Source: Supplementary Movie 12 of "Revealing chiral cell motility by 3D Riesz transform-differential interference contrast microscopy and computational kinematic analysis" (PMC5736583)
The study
The authors turn label-free differential interference contrast (DIC) images into bright-on-dark intensity images with a Riesz transform (RT-DIC), rebuild them in 3D, and measure cell shape and motion by computer in mouse neurons and the slime mould Dictyostelium discoideum.

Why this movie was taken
It films a whole living Dictyostelium cell (axenic strain AX2, cell #1) in a 3D collagen gel in phosphate buffer. No dye is used. Green is RT-DIC intensity; magenta marks tip structures, computed from local image shape and used to find fine protrusions; blue is the intensity-weighted centroid, used as the cell centre. Left panel: top view; right panel: backside view of the same rendering. Stacks were taken every 4 s over about 33 x 33 x 20 µm; playback is 40x actual speed. Scale bars 5 µm. The printed clock is partly hidden by the scale bar and its final reading may not match the stated interval; the coloured Time bar is not explained.

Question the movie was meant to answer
How do the cell, its centroid and its tip structures move and change shape over time in a 3D gel?

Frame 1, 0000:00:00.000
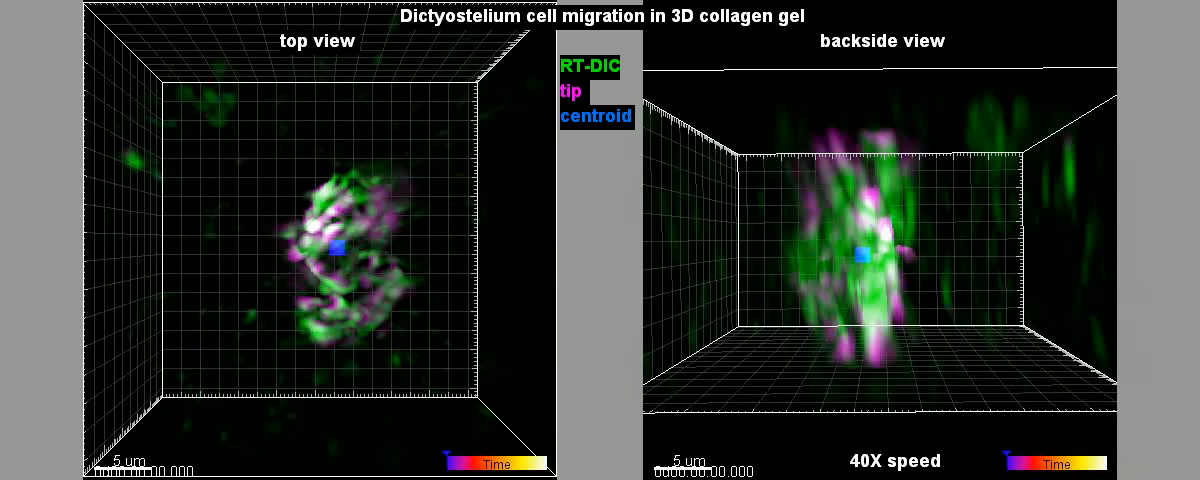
A single Dictyostelium amoeba sits in a collagen mesh, where it can press and grip on all sides rather than only on a flat floor. In other work, these cells move by polymerising branched actin (Arp2/3, downstream of Ras, PI3K and Rac) into pseudopods, or by swelling blebs where pressure lifts membrane off the cortex, while myosin II contracts the rear and sides; confinement and stiffer surroundings favour blebs. Phosphate buffer removes nutrients, but no attractant gradient is described, so the cell may wander rather than head somewhere.

Nothing here labels actin or myosin. RT-DIC reports refractive-index texture, so the bright granules are probably vesicles, other organelles and surface folds, and the dark gaps could be vacuoles or smoother cytoplasm. The tip signal marks shape, and can also pick out internal granules.

At the start the cell is compact, about 10 by 15 µm from above, without one dominant front. Tip structures are scattered over it, with a short side projection near mid-height the best candidate for a true protrusion. The centroid lies near the middle of the body. Its tall, streaked look from behind partly reflects poor depth resolution. The test is whether protrusions persist and the centroid follows them.

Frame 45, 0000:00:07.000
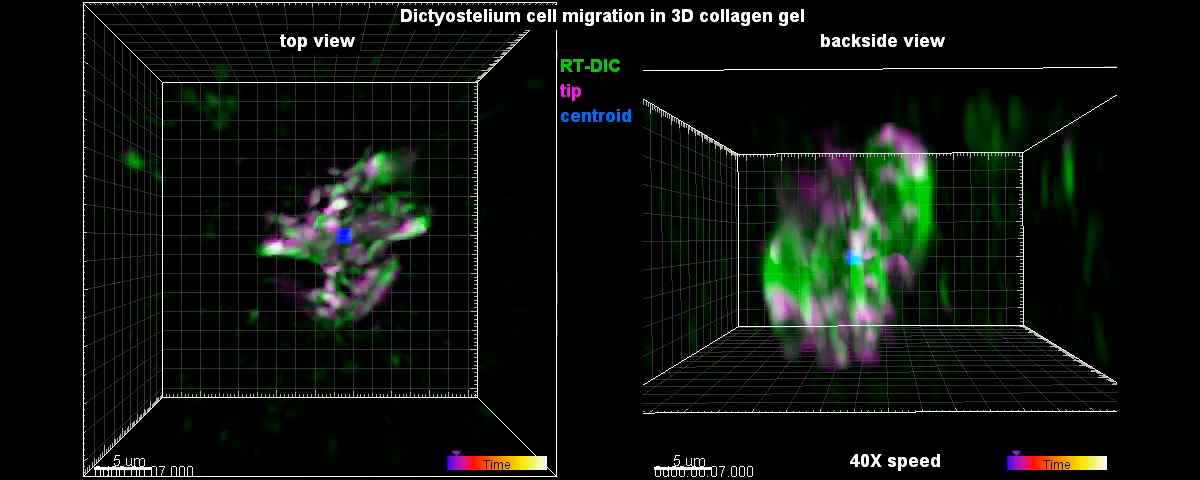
The cell is breaking its compact outline by pushing out on opposite sides at once. The side projection noted at the start persists and lengthens by roughly 2-3 µm, strengthening the case that it is a true protrusion. A thin spike then appears on the opposite flank and thickens into a second arm, while one end of the body extends as a slanted lobe and the opposite end draws in by about 2 µm. The backside view also broadens, so the cell is spreading in 3D.

The narrow, tapered arms probably reflect local actin polymerisation more than blebbing, which usually makes rounded bulges, although the images cannot exclude small blebs. Myosin II contraction might be pulling in the retracting end. The centroid shifts only about 1-1.5 µm, toward the slanted lobe and away from the retracting end, consistent with opposing arms contributing little net movement. Each clock second marks one new stack, so at the stated 4 s interval this spreading took about 28 s, and clock times here need multiplying by four.

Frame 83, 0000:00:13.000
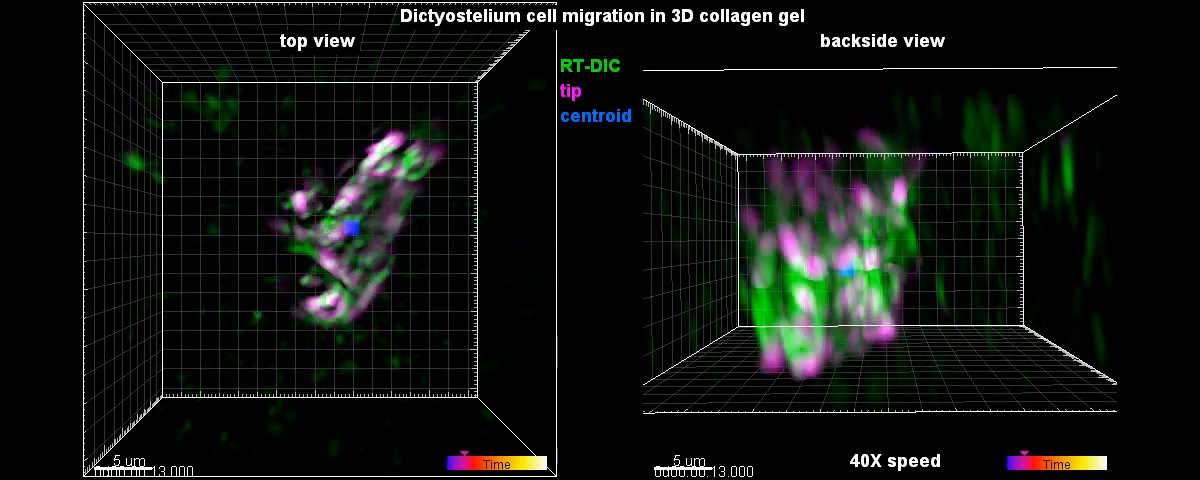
The cell is resolving its competing protrusions into one long axis. The slanted lobe wins: it advances roughly 2 µm and fills with aligned ridges rich in tip signal. The arm on the same flank as the lobe is absorbed into a smoother side, then the opposite arm shortens by about 2 µm, leaving stubby remnants beside a concavity. The far end largely holds its place, so the body is stretching more than travelling, perhaps because that end is still gripping collagen.

From behind, the tall outer loop, probably the retracting arm seen mirrored, shrinks while material builds on the other side and lower down. The centroid moves about 1 µm toward the lobe and slightly deeper.

In other work, pseudopods compete for a limited pool of actin regulators, and membrane tension and lateral myosin II suppress the losers. That could explain this sequence, but neither is labelled, and collagen resistance could also select the winner. A retracting rear would confirm true migration.

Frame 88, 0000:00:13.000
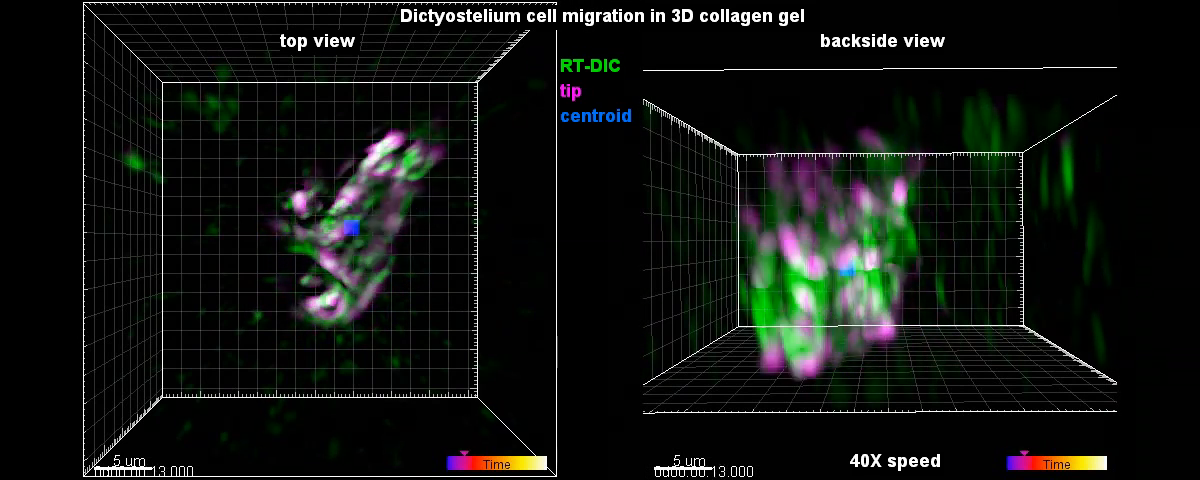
The cell shows no new step here: its outline, tip structures and centroid are the same as before in both views, and the clock still reads 13 s. This is the same time point shown again, so it is not evidence that the amoeba paused or that its actin and myosin activity stopped.

The cell therefore remains stretched along one axis, with the leading lobe extended, the losing arm reduced to stubs on the concave flank, and the far end still in place. Whether that end is gripping collagen or simply has not yet been pulled in by cortical contraction stays open. The next stack that shows the far end drawing in, or the lobe collapsing, would separate true migration from a temporary stretch.

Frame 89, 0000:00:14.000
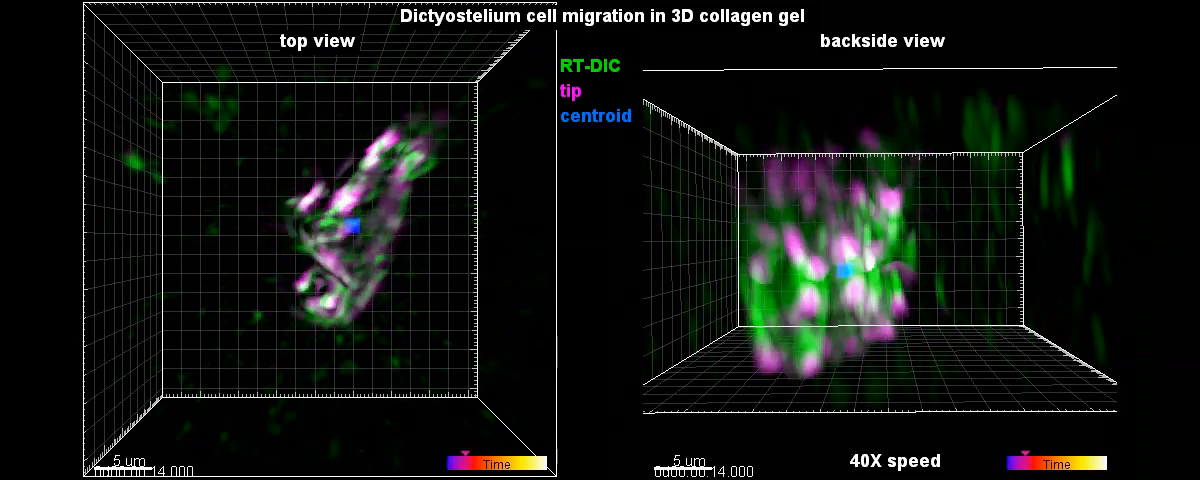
The amoeba is tidying up its long axis rather than travelling. On the concave flank the last pointed remnant of the losing arm draws back by about 1 µm, and the neighbouring stub now lies more nearly parallel to the body. At the front, a faint, narrow extension reaches roughly 1 µm past the lobe. It could be a new thin protrusion, but its signal is too weak to tell whether it will last.

The far end has not pulled in. Its texture rearranges into a rounder loop on the concave side, and the centroid shifts by less than about 0.5 µm, so stretching without net movement still fits best. Lateral cortical tension, probably from myosin II, could be clearing the side while actin assembly continues at the lobe, though neither is labelled.

From behind, several tip-positive spots brighten, fade or change shape inside the body without a matching change in outline. They may be moving vesicles or surface folds, and should not be counted as new pseudopods.

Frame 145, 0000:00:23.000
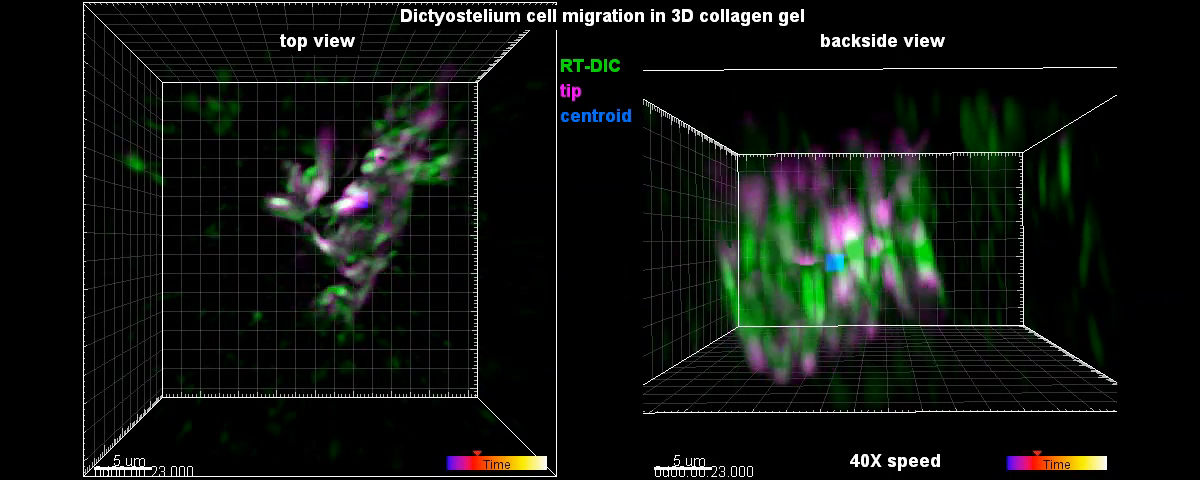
The amoeba is now shifting its mass forward while reopening the flank it seemed to be silencing. The stub on the concave side lengthens into a narrow, tip-rich arm roughly 5 µm long, running nearly parallel to the lobe, and a second arm then pushes out sideways from the same base. The backside view also broadens on that side. The earlier reading that this flank was being cleared was therefore premature: the stub became the base of new protrusions.

The faint extension beyond the lobe persists and lengthens, and the lobe widens with a side branch. In other work, *Dictyostelium* commonly makes pseudopods by splitting existing ones, so renewed Arp2/3-driven actin assembly is probable, with collagen perhaps dividing the front.

The far end thins and its loop breaks up, but its tip barely retreats. The centroid moves about 2 µm toward the lobe, suggesting that contents flow forward past a still-held rear, though fading rear texture would also shift this intensity-weighted centre.

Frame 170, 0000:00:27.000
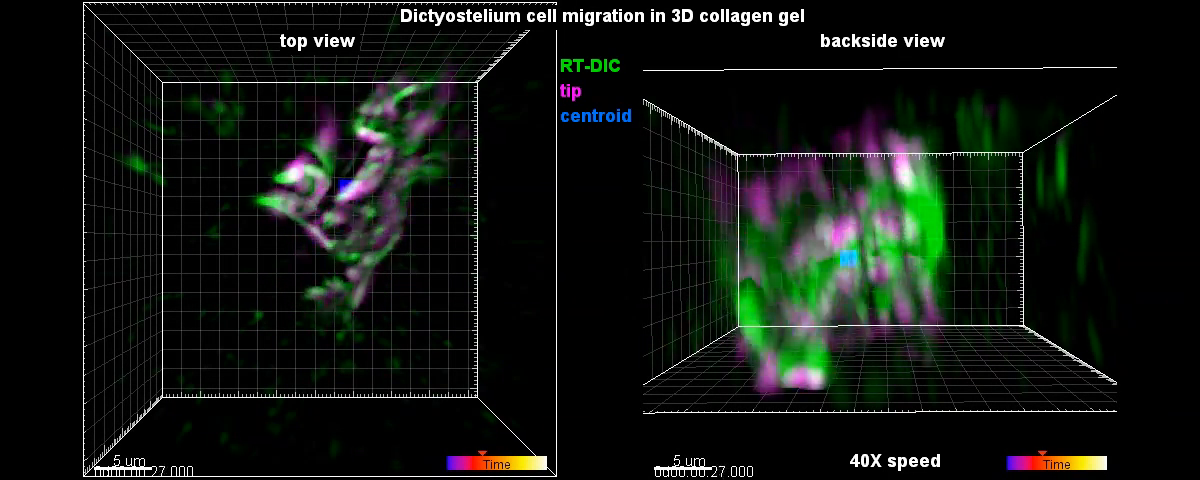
The amoeba is turning its forked front into two broader, rounder ones. On the concave flank, the narrow arm beside the lobe fades while the sideways arm gains about 1 µm and their shared base reshapes into curved ridges. The lobe's edge also becomes a set of continuous curved ridges. From behind, the flank side builds into a tall, dense column, and several loose streaks, probably the lobe seen mirrored, merge into one blunt, tip-capped foot.

Merging of small spikes into wider fronts suggests spreading actin-driven pseudopods. The hooked ridges could instead be ruffles or a macropinocytic cup, which axenic strains such as AX2 make readily, or the edges of blebs; shape alone cannot decide.

The far end fades, then reappears thinner and perhaps 1 µm shorter, a first hint of retraction. The centroid moves about 2 µm into the cleft between the fronts, so the flank now competes with the lobe instead of merely branching from its side.

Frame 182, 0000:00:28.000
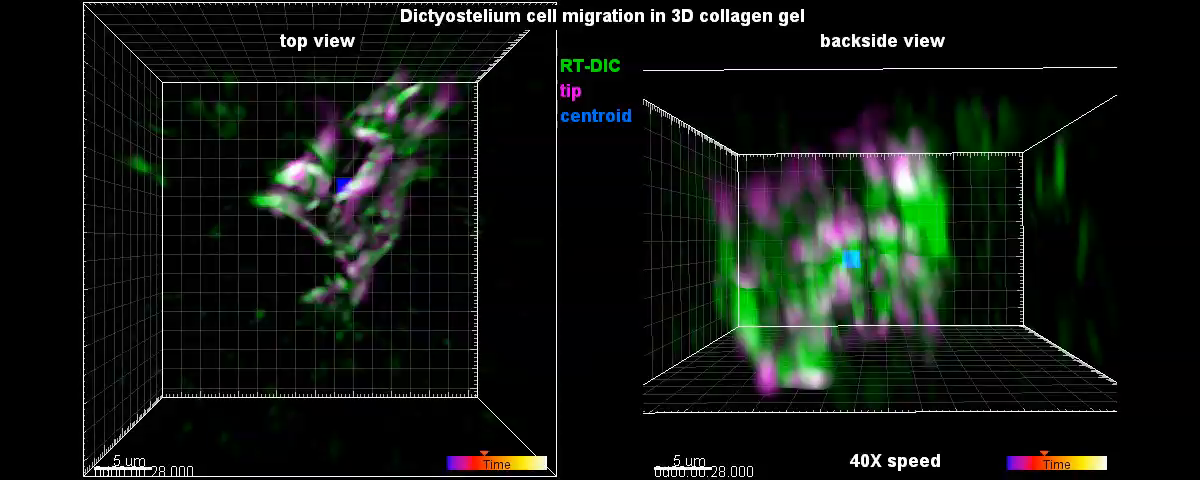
The amoeba keeps both fronts and adds only a small step to each, so neither has won yet. The sideways arm on the concave flank reaches about 0.5 µm further, and its separate hooked ridges close into a denser, broader mass. From behind, the flank column also fills in. The lobe holds its length while its continuous edge ridges break into shorter pieces. The blunt foot stays in place, but tip signal weakens on its cap and strengthens on the neighbouring point.

The closing hooks fit a filling pseudopod or folding ruffle better than a smooth bleb. A macropinocytic cup closing remains possible, but no enclosed vesicle can be followed inward. Actin assembly is probably still supplying both fronts.

The far end keeps its place, with at most 0.5 µm of shortening, so retraction remains only hinted at. The centroid moves less than 0.5 µm, toward the flank, showing little net travel while the surface remodels.

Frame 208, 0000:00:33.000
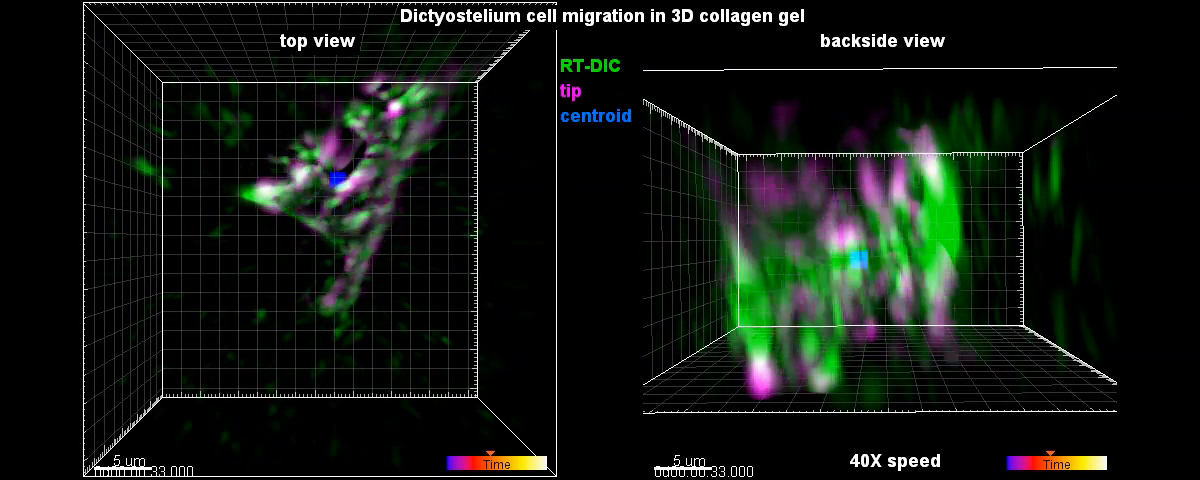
The amoeba is backing the sideways arm on the concave flank and pulling itself into a taut, three-cornered shape. The arm gains about 1 µm, mostly early in the interval, then holds and sharpens into a dense wedge. From behind, the flank column grows taller and reaches about 1-1.5 µm outward, so the growth has depth too. The curved mass beside the arm loosens into specks, so it looks more like a transient ruffle or fold than the filling pseudopod I favoured.

At the lobe, tip signal gathers into one bright spot without clear advance, while the blunt foot separates into two points.

The far end loses its side spur and narrows into a straight tail, but its tip reaches up to 1 µm further back, which weakens the earlier hint of retraction. Straight edges running between corners suggest cortical tension, perhaps from myosin II, acting between points held by collagen. The gel supports this: specks just beyond the sideways arm shift about 0.5 µm toward the cell while distant specks stay put, so the cell is probably pulling its matrix inward, as it pulls flat substrates in other work (PMC8666840). The centroid moves under 1 µm toward the flank side, so material shifts while the rear stays held.

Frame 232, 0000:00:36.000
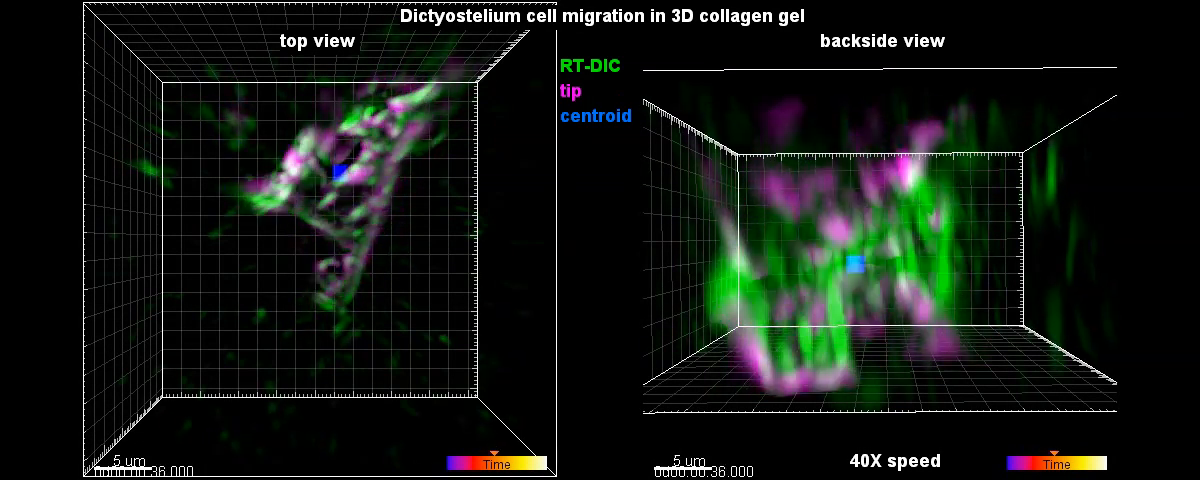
The amoeba is switching its growth back to the lobe while the sideways arm softens into a broader edge. Early in the interval, the lobe's compact bright spot becomes a straight streak reaching roughly 2 µm further. From behind, that side bulges outward, and the foot's two points then join along a broad tip-rich base, probably as renewed actin assembly widens the front in depth.

The arm holds its reach, but its dense wedge loosens and its column behind splits into strands. The specks beside it merge into a band running toward the lobe, so my dismissal of that mass as a transient ruffle was premature. The band could be a filling pseudopod or the rim of a macropinocytic cup, since a dark space lies behind it.

The rear tip still holds. A ring about 2 µm wide forms in the tail, possibly a contractile vacuole, which expels water in dilute buffer, or a membrane fold. The centroid moves nearly 1 µm toward the lobe and slightly deeper, so mass shifts forward without rear retraction.

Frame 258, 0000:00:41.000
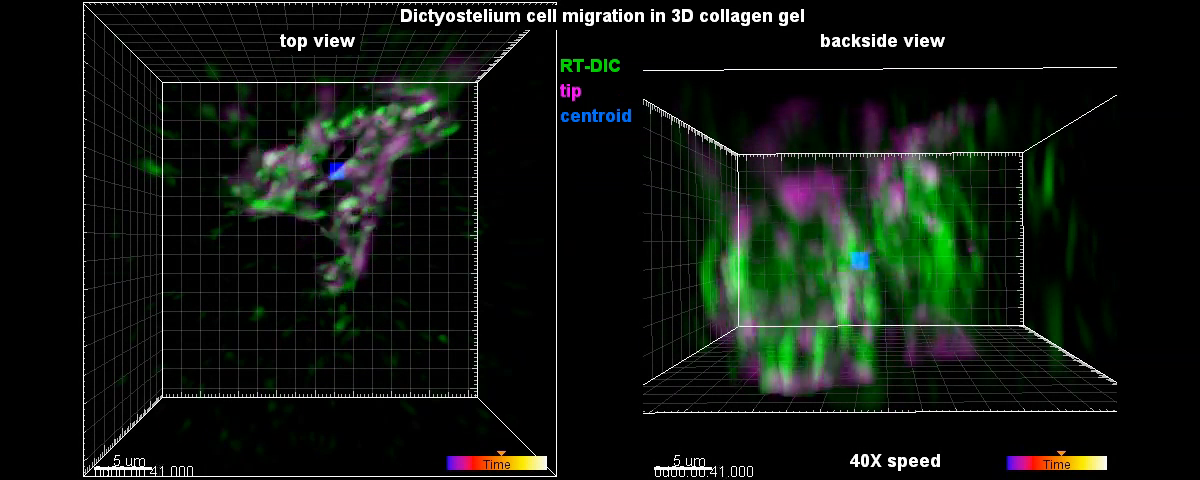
The amoeba is relaxing its taut triangle and spreading both fronts, while its rear gives the clearest sign so far of drawing in. The sideways arm turns from a dense wedge into a broad, granular front and reaches about 1-1.5 µm further, and its column also widens outward from behind. The lobe's long streak fades, but its end widens by 1-2 µm toward the opposite flank, so the previous advance became a blunt front instead of a lasting spike. From behind, the lobe's foot narrows and loses tip signal, perhaps as a deep contact weakens.

The tail ring lasts through the interval, about 20 s at the stated stack rate, while its rim breaks up and its dark centre fills with granular texture. In other work, single contractile vacuoles fill and empty over about 30-120 s (PMC7262877), so the duration fits one, but a folding membrane would look similar and no expulsion is visible yet. The tail tip ends up roughly 1 µm shorter and blunter, probably through cortical contraction or loosened collagen grip.

The centroid moves less than 0.5 µm, so opposing spread still cancels. The dark space beside it persists, giving no sign of a macropinocytic cup closing.

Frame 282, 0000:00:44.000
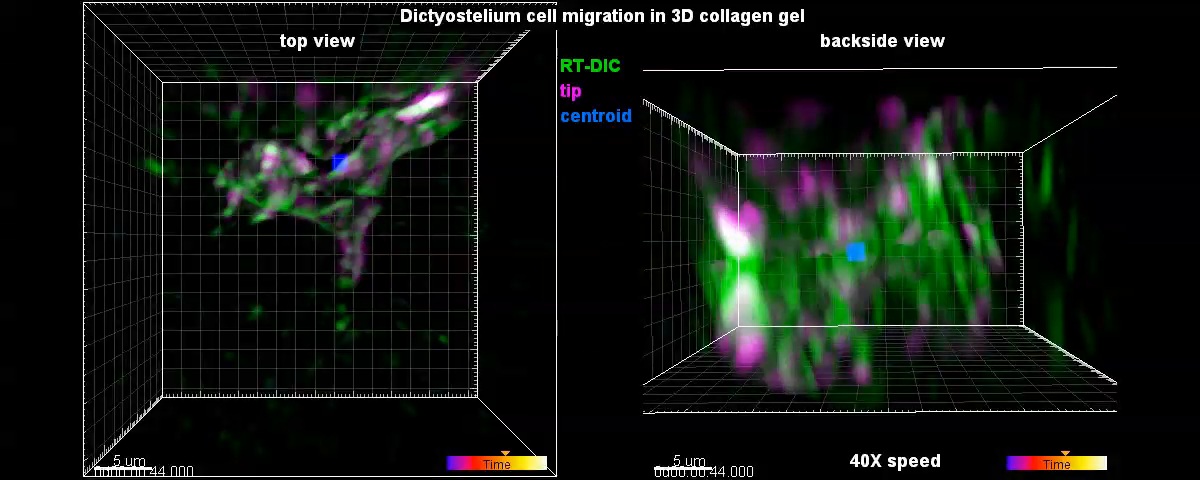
The amoeba is concentrating activity back into the lobe while its rear empties into a thin tail. Along the lobe's outer edge, RT-DIC and tip signal build steadily into a straight streak 4-5 µm long, but the lobe advances little. My view that its spike had given way to a blunt front was premature, since the front sharpens again. The streak could be an actin-rich ridge or fold, or membrane pressed against a collagen fibre; brightness alone does not report actin. From behind, it forms a tall column with a tip-positive cap at each end, probably one structure blurred in depth rather than two protrusions.

The sideways arm still gains about 1 µm, through small spikes, so it has not lost. The tail ring collapses between one stack and the next, within about 4 s, leaving a hook that the tail then sheds as it narrows. An expelling contractile vacuole or an unfolding membrane could both do this. A taut, concave edge spans from arm to tail, consistent with cortical tension. The tail tip retreats under 1 µm. The centroid moves nearly 1 µm lobeward, and the dark space beside it narrows without a visible internalised vesicle. Forward mass transfer still outpaces rear retraction.

